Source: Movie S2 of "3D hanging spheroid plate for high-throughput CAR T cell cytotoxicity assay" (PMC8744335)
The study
The authors built a 24-well plate (3DHSP) in which tumor cells form spheroids in hanging drops, are mixed with CAR T cells, and are then deposited into a spheroid well joined to a waste well by a channel 40 µm high. The whole plate can be tilted. They test it as a format for CAR T cytotoxicity assays.

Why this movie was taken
It belongs to the tests of plate tilt angle. A spheroid of BT474 cells (human HER2-positive breast tumor line) had been treated for 24 h with human T cells carrying a HER2-recognizing CAR, at 4 T cells per tumor cell. The plate was then tilted to 20° and returned to 0°. Single panel, apparently transmitted light, with no fluorescent marker visible. The caption gives 20 s duration at 1 s intervals; no clock is printed, and the file's frame count does not match this exactly. Scale bar 200 µm.

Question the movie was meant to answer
What happens to the spheroid and to the cells around it, if anything, when the plate is tilted and returned?

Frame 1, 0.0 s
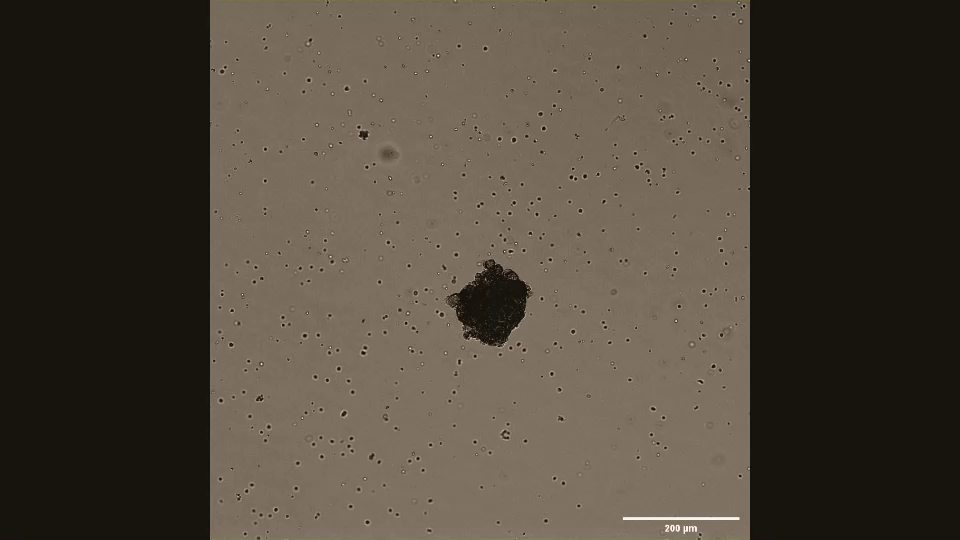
A BT474 spheroid sits on the well floor after a day with HER2-directed CAR T cells, still a single compact body about 140 µm across and too dense for light to pass through its core. BT474 cells are epithelial and normally hold together through cadherin junctions, so a spheroid behaves mechanically as one piece. CAR T cells bind HER2 on the exposed cells, form synapses and deliver perforin and granzymes, so killing is expected to begin at the surface. Here the margin is uneven, with rounded, translucent bodies about the size of single tumor cells bulging from it. These are probably loosening or dying cells, although untreated BT474 spheroids can also be lumpy, and no death marker is present.

Hundreds of separate round bodies, mostly under 10 µm, lie scattered around it. Their size fits T cells that are not engaged with the tumor, with some debris likely mixed in; a few small clumps could be T-cell clusters or shed tumor fragments. T cells already inside the spheroid cannot be resolved.

Tilting will test attachment: gravity and flow should move whatever is loose, while the 40 µm channel is too low for an intact spheroid of this size but passable for single cells. A single frame cannot show whether anything is moving yet.

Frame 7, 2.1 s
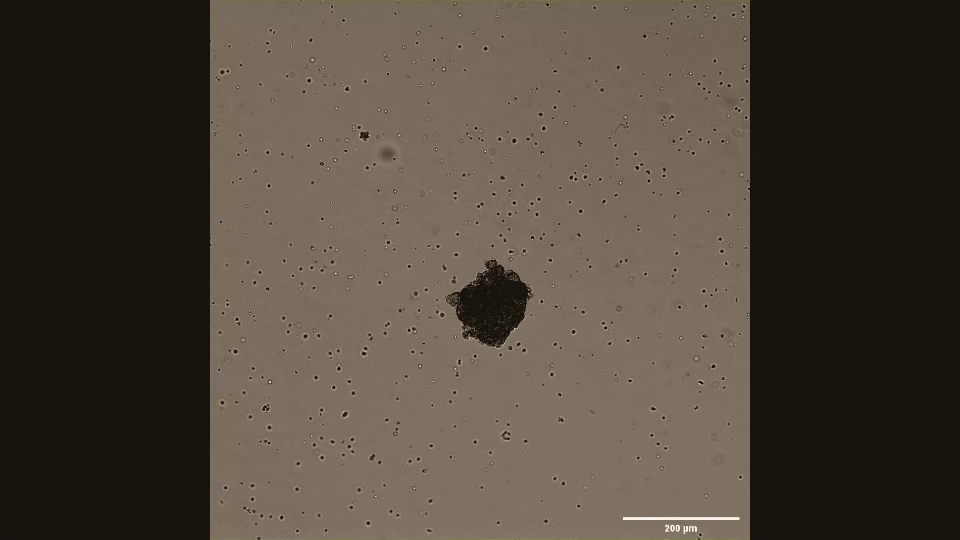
Liquid flows past the spheroid, sorting the surrounding bodies into those that ride along and those that stay put, and its push is already weakening. Many small, bright-centred bodies drift in the same oblique direction; the fastest cover about 30 µm, starting near 18 µm per second and ending nearer 11, while one small clump covers about 19 µm. Activated T cells crawl at about 5 µm per minute on ICAM-1 (PMC3428288), so even with an uncertain clock this is passive transport. Small bodies outpacing a clump fits flow better than sliding under gravity. The movers are probably debris, dying cells or cells suspended just above the floor.

About two thirds of the dark, T-cell-sized bodies move less than 1 µm per second, so they are probably settled on or weakly stuck to the floor, where flow is slowest. That does not show whether they are alive. At the spheroid's downstream margin a small body slips out from the dark mass by 0.7 s and drifts up against a settled dark cell. It could have passed beneath or over the spheroid, or come loose from it.

The spheroid is not quite fixed. It turns about 2° clockwise in the plane of view while its centre stays within a micrometre, and its bulging surface cells turn with it. The tilt itself cannot be read here.

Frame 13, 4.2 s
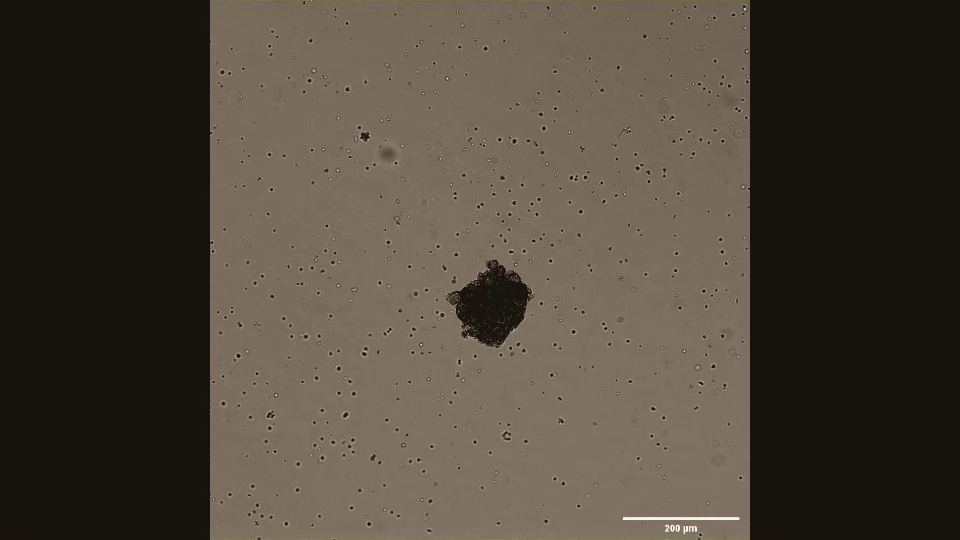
The drift past the spheroid continues in the same oblique direction but has weakened. The fastest bright-centred bodies cover about 22–25 µm in this interval, against roughly 30 µm before, and the small clump covers about 15 µm rather than 19. The same bodies slow together, so the change lies in the liquid carrying them, perhaps a falling driving pressure as fluid levels equalise. A change in plate angle could do the same, but the whole field stays in focus, which argues against the plate swinging under the lens.

Most dark, T-cell-sized bodies again stay within a few micrometres of their places, so weak adhesion or the slow fluid next to the floor still holds them. The small body that emerged at the spheroid's downstream margin slides across the settled dark cell it met and moves on, leaving that cell in place. Contact alone therefore neither captured the passer-by nor dislodged the settled cell.

The BT474 spheroid turns about another 2° clockwise as one body, and its bulging surface cells keep their arrangement on it. Any loosening caused by CAR T attack has not gone far enough for this flow to strip those large cells away, though that does not show they are alive.

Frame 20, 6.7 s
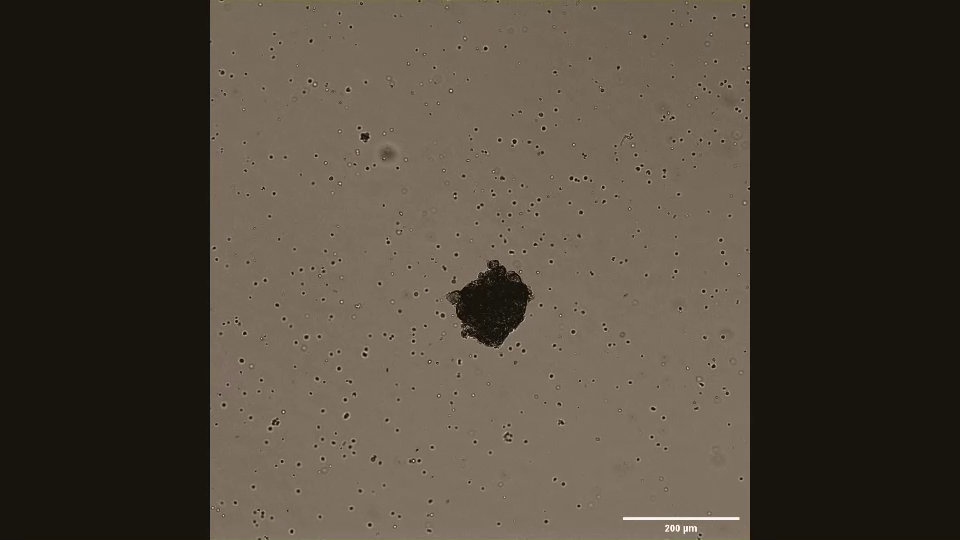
The flow past the spheroid has settled to a nearly steady pace rather than continuing to fade quickly. Bright-centred bodies travel about 30 µm in the same oblique direction over this slightly longer interval, 11–12 µm per second, and the small clump covers about 14 µm, so it is falling behind. Liquid is therefore probably still draining toward one side, with no reversal.

The BT474 spheroid turns a further degree or so clockwise, more slowly than before, as expected if the weaker flow is what twists it. Its bulging surface cells turn with it, and most dark, T-cell-sized bodies near it hold their places, so the floor beneath is not moving. This is a gentle test of adhesion. If the drifting bodies ride about 10 µm above the floor, which is a guess, the shear there would be only about a millipascal, far below what cell–cell junctions usually bear. Even cells loosened by CAR T attack could stay attached, so the intact margin says little about killing.

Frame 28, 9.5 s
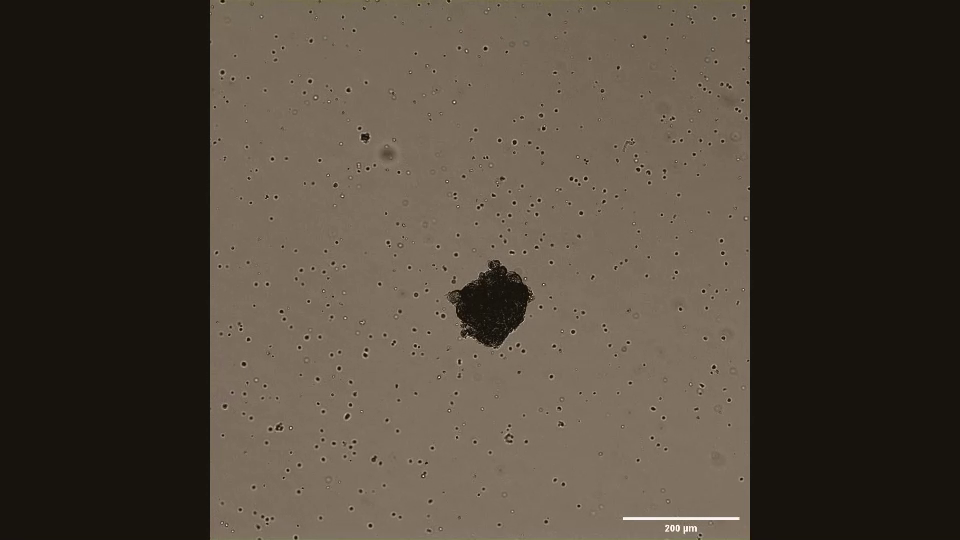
The loose cells around the spheroid are more varied than a simple split into drifting and settled. Most dark, T-cell-sized bodies hold still, but a few beside the spheroid creep about 10–13 µm in the drift direction, passing stationary neighbours only a few cell widths away. At 4–5 µm per second this is far too fast for T-cell crawling, so they are probably rolling or sliding near the floor, with little or no adhesion. Dead cells could behave the same way.

The liquid keeps moving the same way without reversal: the fastest bright-centred bodies cover about 30 µm, or 11 µm per second, much as before. The small clump has slowed more, from about 5 to under 4 µm per second, perhaps because it has settled closer to the floor.

The BT474 spheroid's centre stays within about a micrometre of its place, but the mass turns roughly another degree clockwise. Its large surface cells stay on. Near 8.8 s a small, faint body comes out from under the spheroid's downstream tip and drifts away; it may be passing through the gap beneath or over the mass, or be a shed fragment.

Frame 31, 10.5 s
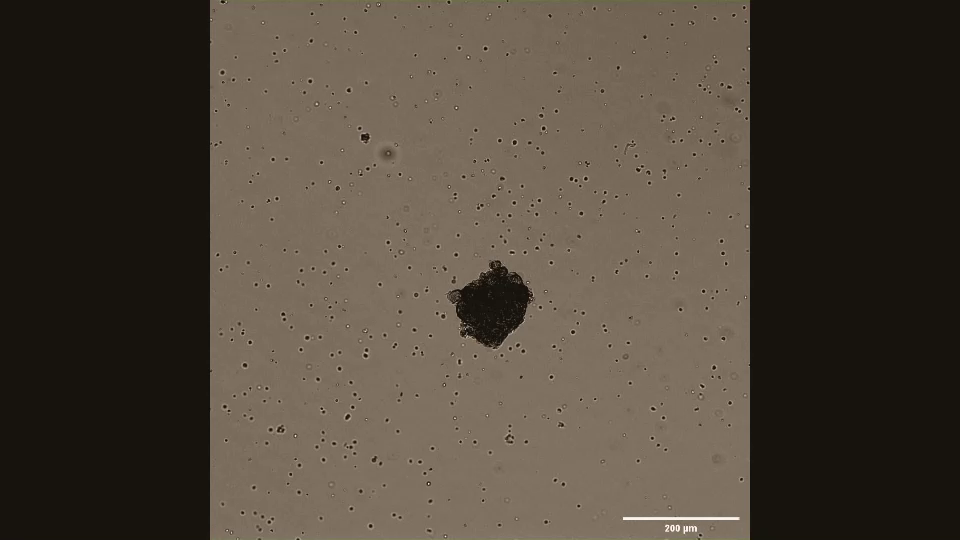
The liquid around the spheroid keeps moving in the same oblique direction at an unchanged pace. The fastest bright-centred bodies cover about 15 µm in this short interval, which fits the earlier 11 µm per second once the uneven spacing of the frame times is allowed for. No reversal appears.

Paths around the spheroid now show directly that liquid carries these bodies: they swing aside as they near it and bend back together downstream, as streamlines do around an obstacle, whereas bodies sliding under gravity would mostly keep their heading until contact. One bright-centred body slips past about 20 µm from the margin without being caught. At that distance a CAR cannot touch HER2, so this says nothing about binding. A blurred body, probably floating well above the floor, drifts onto the upstream bulges and is lost against the dark mass, so some material likely crosses over the top.

The scattered dark cells again show a range of grip on the floor. Many near the spheroid hold their places, some creep about 4–6 µm, and a few travel about 9–11 µm. Probably they differ in adhesion or in height above the floor; viable T cells and dead cells cannot be told apart here. The BT474 spheroid has turned by about 7° since the start, with its bulging surface cells still attached.

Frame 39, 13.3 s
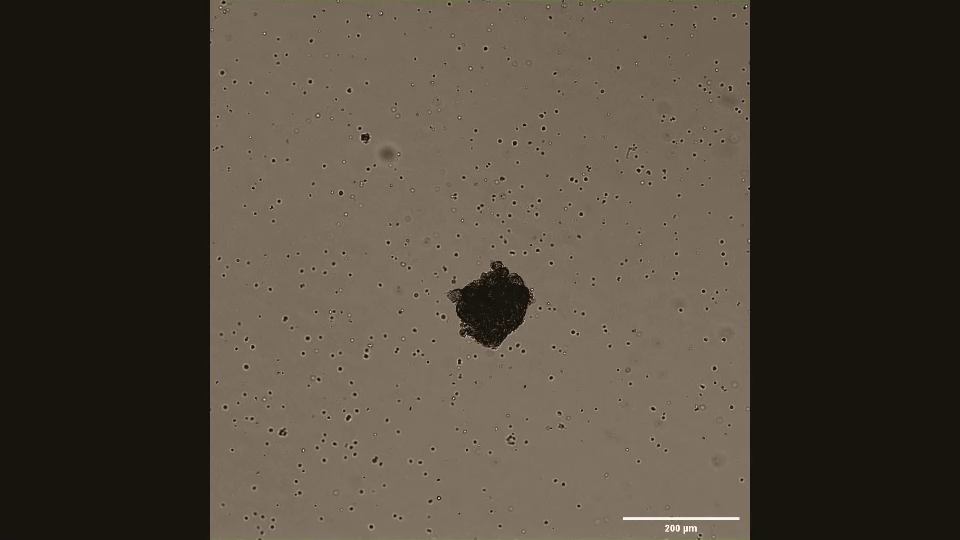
The liquid still carries loose bodies past the spheroid in the same oblique direction, perhaps a little more slowly: the fastest bright-centred bodies cover roughly 26–29 µm, about 10 µm per second. Slowly weakening drainage would explain this, though uncertain timing could too. No reversal appears.

One small body follows the spheroid's shoulder, within a few micrometres of a tuft of small translucent surface bodies, and moves only about 15 µm. The slow fluid layer beside a solid surface would hold it back, as would brief contact. It keeps moving, so there is no sign of firm CAR–HER2 binding, and it may not be a T cell. At the downstream tip a blurred body, out of the focal plane, drifts out from the dark mass, which supports a route over the top for some suspended material.

Dark cells keep their range of grip: many stay put while others slide about 9–16 µm. The BT474 spheroid's centre shifts by less than a micrometre, but the mass turns nearly 2° more, carrying its bulging surface cells with it.

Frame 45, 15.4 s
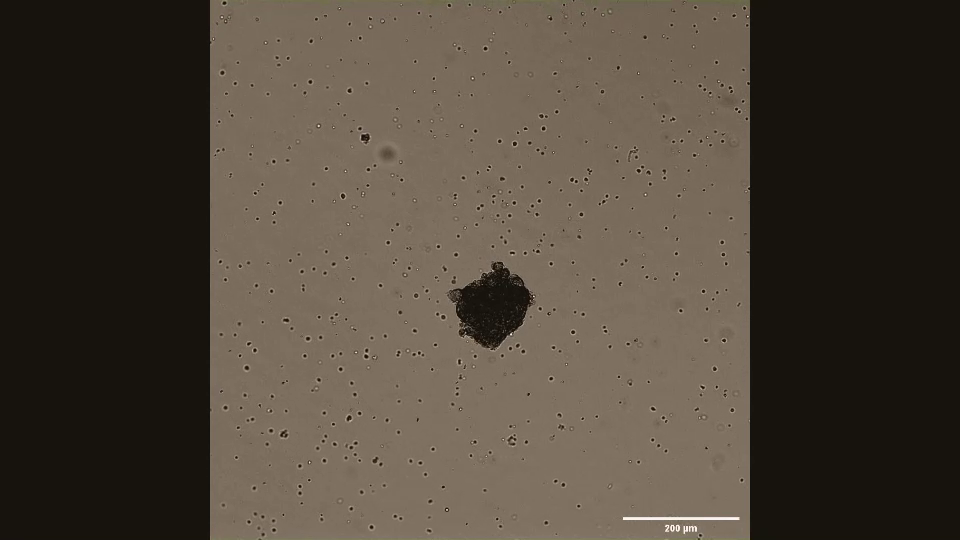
The liquid around the BT474 spheroid is still draining the same way. The fastest bright-centred bodies cover roughly 20–23 µm, about 10 µm per second, so the flow is close to its earlier pace. Early in the interval every drifting body slows to about half together and then recovers; uneven frame timing is at least as likely as a pulse in the flow. There is no reversal.

The small body at the spheroid's shoulder now slides along the tuft of translucent surface bodies, covering about 12 µm in apparent contact without pausing. Whatever it is, a lasting CAR–HER2 synapse does not form in that time. A small bright body also appears at the downstream margin, close to where one slipped out at the start. The flow would bring it from across the opaque mass, so it may have passed over or under the spheroid. It could also be a fragment released from the surface; its appearance alone cannot distinguish these.

Some dark, T-cell-sized bodies slide about 7–14 µm while many neighbours hold still, so differences in grip or height persist. The spheroid turns by about another degree and its centre shifts about a micrometre downstream, with its large bulging surface cells attached and no visible break-up.

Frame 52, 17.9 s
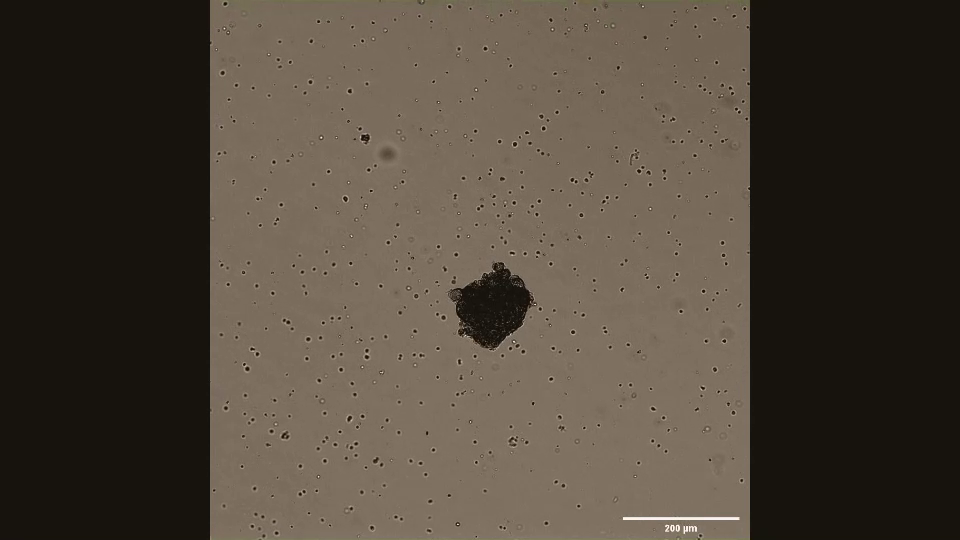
The small bright body that appeared at the spheroid's downstream edge is now clearly free of it. It drifts about 12–14 µm and leaves open liquid between itself and the tumor cells, so no firm CAR–HER2 bond or cell junction holds it. Its pace, about 5 µm per second, is half that of bodies in open liquid, as expected close to a surface. The spheroid margin beside it shows no obvious new gap, which slightly favours a passing body over a shed fragment, but a piece this small could leave no visible mark.

The second small body keeps sliding along the shoulder tuft, about 14 µm more, and nears its downstream end. It is slowed by the surface but not held by it.

The liquid around the spheroid still drains the same way: the fastest bodies cover about 25–29 µm, or 10–11 µm per second. No reversal appears. The small clump has almost stopped, moving about 3 µm, so it has probably settled or gained a grip on the floor.

Some dark, T-cell-sized bodies slide about 7–11 µm while many neighbours stay put. The BT474 spheroid turns by 1–2° more with its large bulging surface cells in place.

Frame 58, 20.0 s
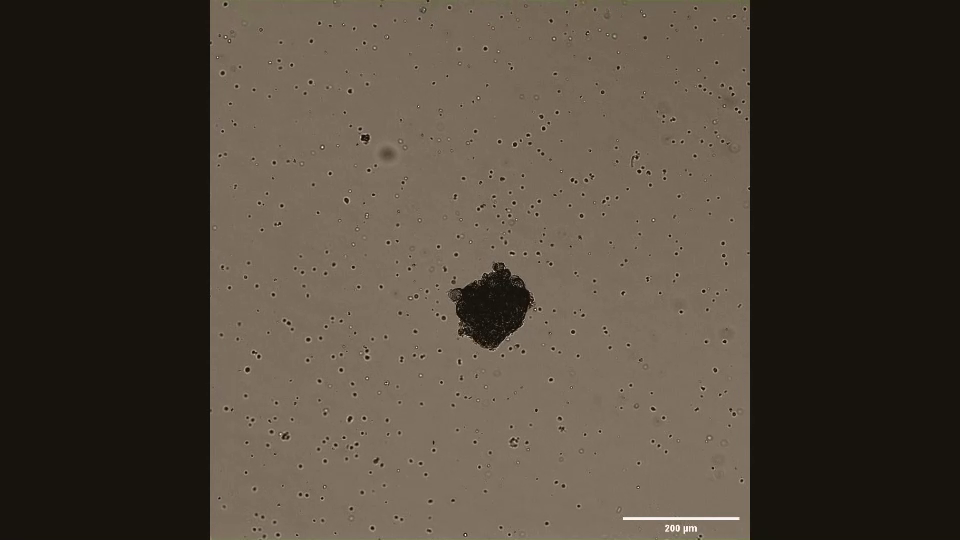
The liquid keeps draining past the BT474 spheroid, perhaps more gently: the fastest bodies cover about 20 µm, or 10 µm per second, still in the same direction. Some dark, T-cell-sized bodies slide about 6–12 µm, while most neighbours remain held on the floor. The small clump has now stopped.

The small body that left the spheroid's downstream edge drifts up against one of the stationary dark cells and dims as it overlaps it. The movie ends before showing whether it stops; an earlier body slid across a neighbouring cell and carried on. Another bright body appears at nearly the same edge, and the one that slid along the shoulder tuft comes off its downstream end uncaptured. Repeated arrivals fit paths around, over or under the spheroid, but repeated shedding remains possible.

The spheroid almost stops turning and ends the movie about 12° clockwise of its starting pose, with its centre about 4 µm downstream and its large bulging surface cells attached. Over these 20 seconds, the liquid moves part of the loose population and pivots the tumor mass but does not visibly break it up. With no reversal and no death marker, the plate's return stays unseen and CAR T killing unmeasured.

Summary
HER2-directed CAR T cells kill by contact, while cell–cell junctions normally hold BT474 cells together as one body. This movie tests mechanics rather than killing. From the first frames liquid flows past a compact spheroid of about 140 µm: loose bodies swing around it and converge again downstream. The fastest slow from about 18 to 11 µm per second within two seconds, then hold near 10–11. Around 60–70% of the dark, T-cell-sized bodies move less than 1 µm per second. Most of these still creep a few micrometres downstream over 20 s, so few are truly fixed.

The spheroid turns about 12° clockwise in the viewing plane, fastest while the flow is fastest, and its centre shifts about 4 µm downstream. Its bulges turn together, so the surface cells remain coupled. Small bodies emerge at its downstream margin at about 0.7, 8.8, 15.4 and 19.3 s, either passing by or shed. One slides along a tuft of surface cells for several seconds and leaves uncaptured.

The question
Partly answered. Loose cells and debris are carried one way throughout, while most T-cell-sized bodies stay near the floor. The spheroid stays visibly whole but pivots slowly. The tilt and the return to 0° are not seen: the field keeps its focus, although a 20° tilt would raise one side of it by about 300 µm, and no flow reversal appears. Unless the optics tilted too, the recording was probably made at one angle. A flow that starts fast and fades suggests liquid levels relaxing after the return, which is a guess. The companion Movie S3 shows the tilting on a motorised stage with no microscope in view. Entry of cells into the channel or waste well is not in view. Without an untreated or untilted spheroid or a death marker, effects of tilt, CAR T attack and residual flow cannot be separated.

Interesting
First, the spheroid pivots while nearby floor-bound cells stay put. Combining its turn with its small shift places the pivot roughly 20 µm from its centre, as if flow twists an uneven body held at a small contact. I am confident of the turning, not of the cause; some rolling is possible. Surface landmarks tracked in 3D, flow beads and plates of different adhesiveness would test this.

Second, settling appears one-way. A small clump slows from about 9 µm per second to a stop, and a few single cells go from moving to still, while no settled cell was tracked breaking loose. Flow alone fits less well, because the fastest bodies keep moving. Height-resolved tracking with T-cell and tumor labels would separate sinking from adhesion.

Third, similar-looking dark cells either slide or stay. This could reflect activation, adhesion or death, but height is an equal rival; confidence in any cause is low. Viability dye, CD3 and activation staining, integrin blockade and controlled flow could separate these.

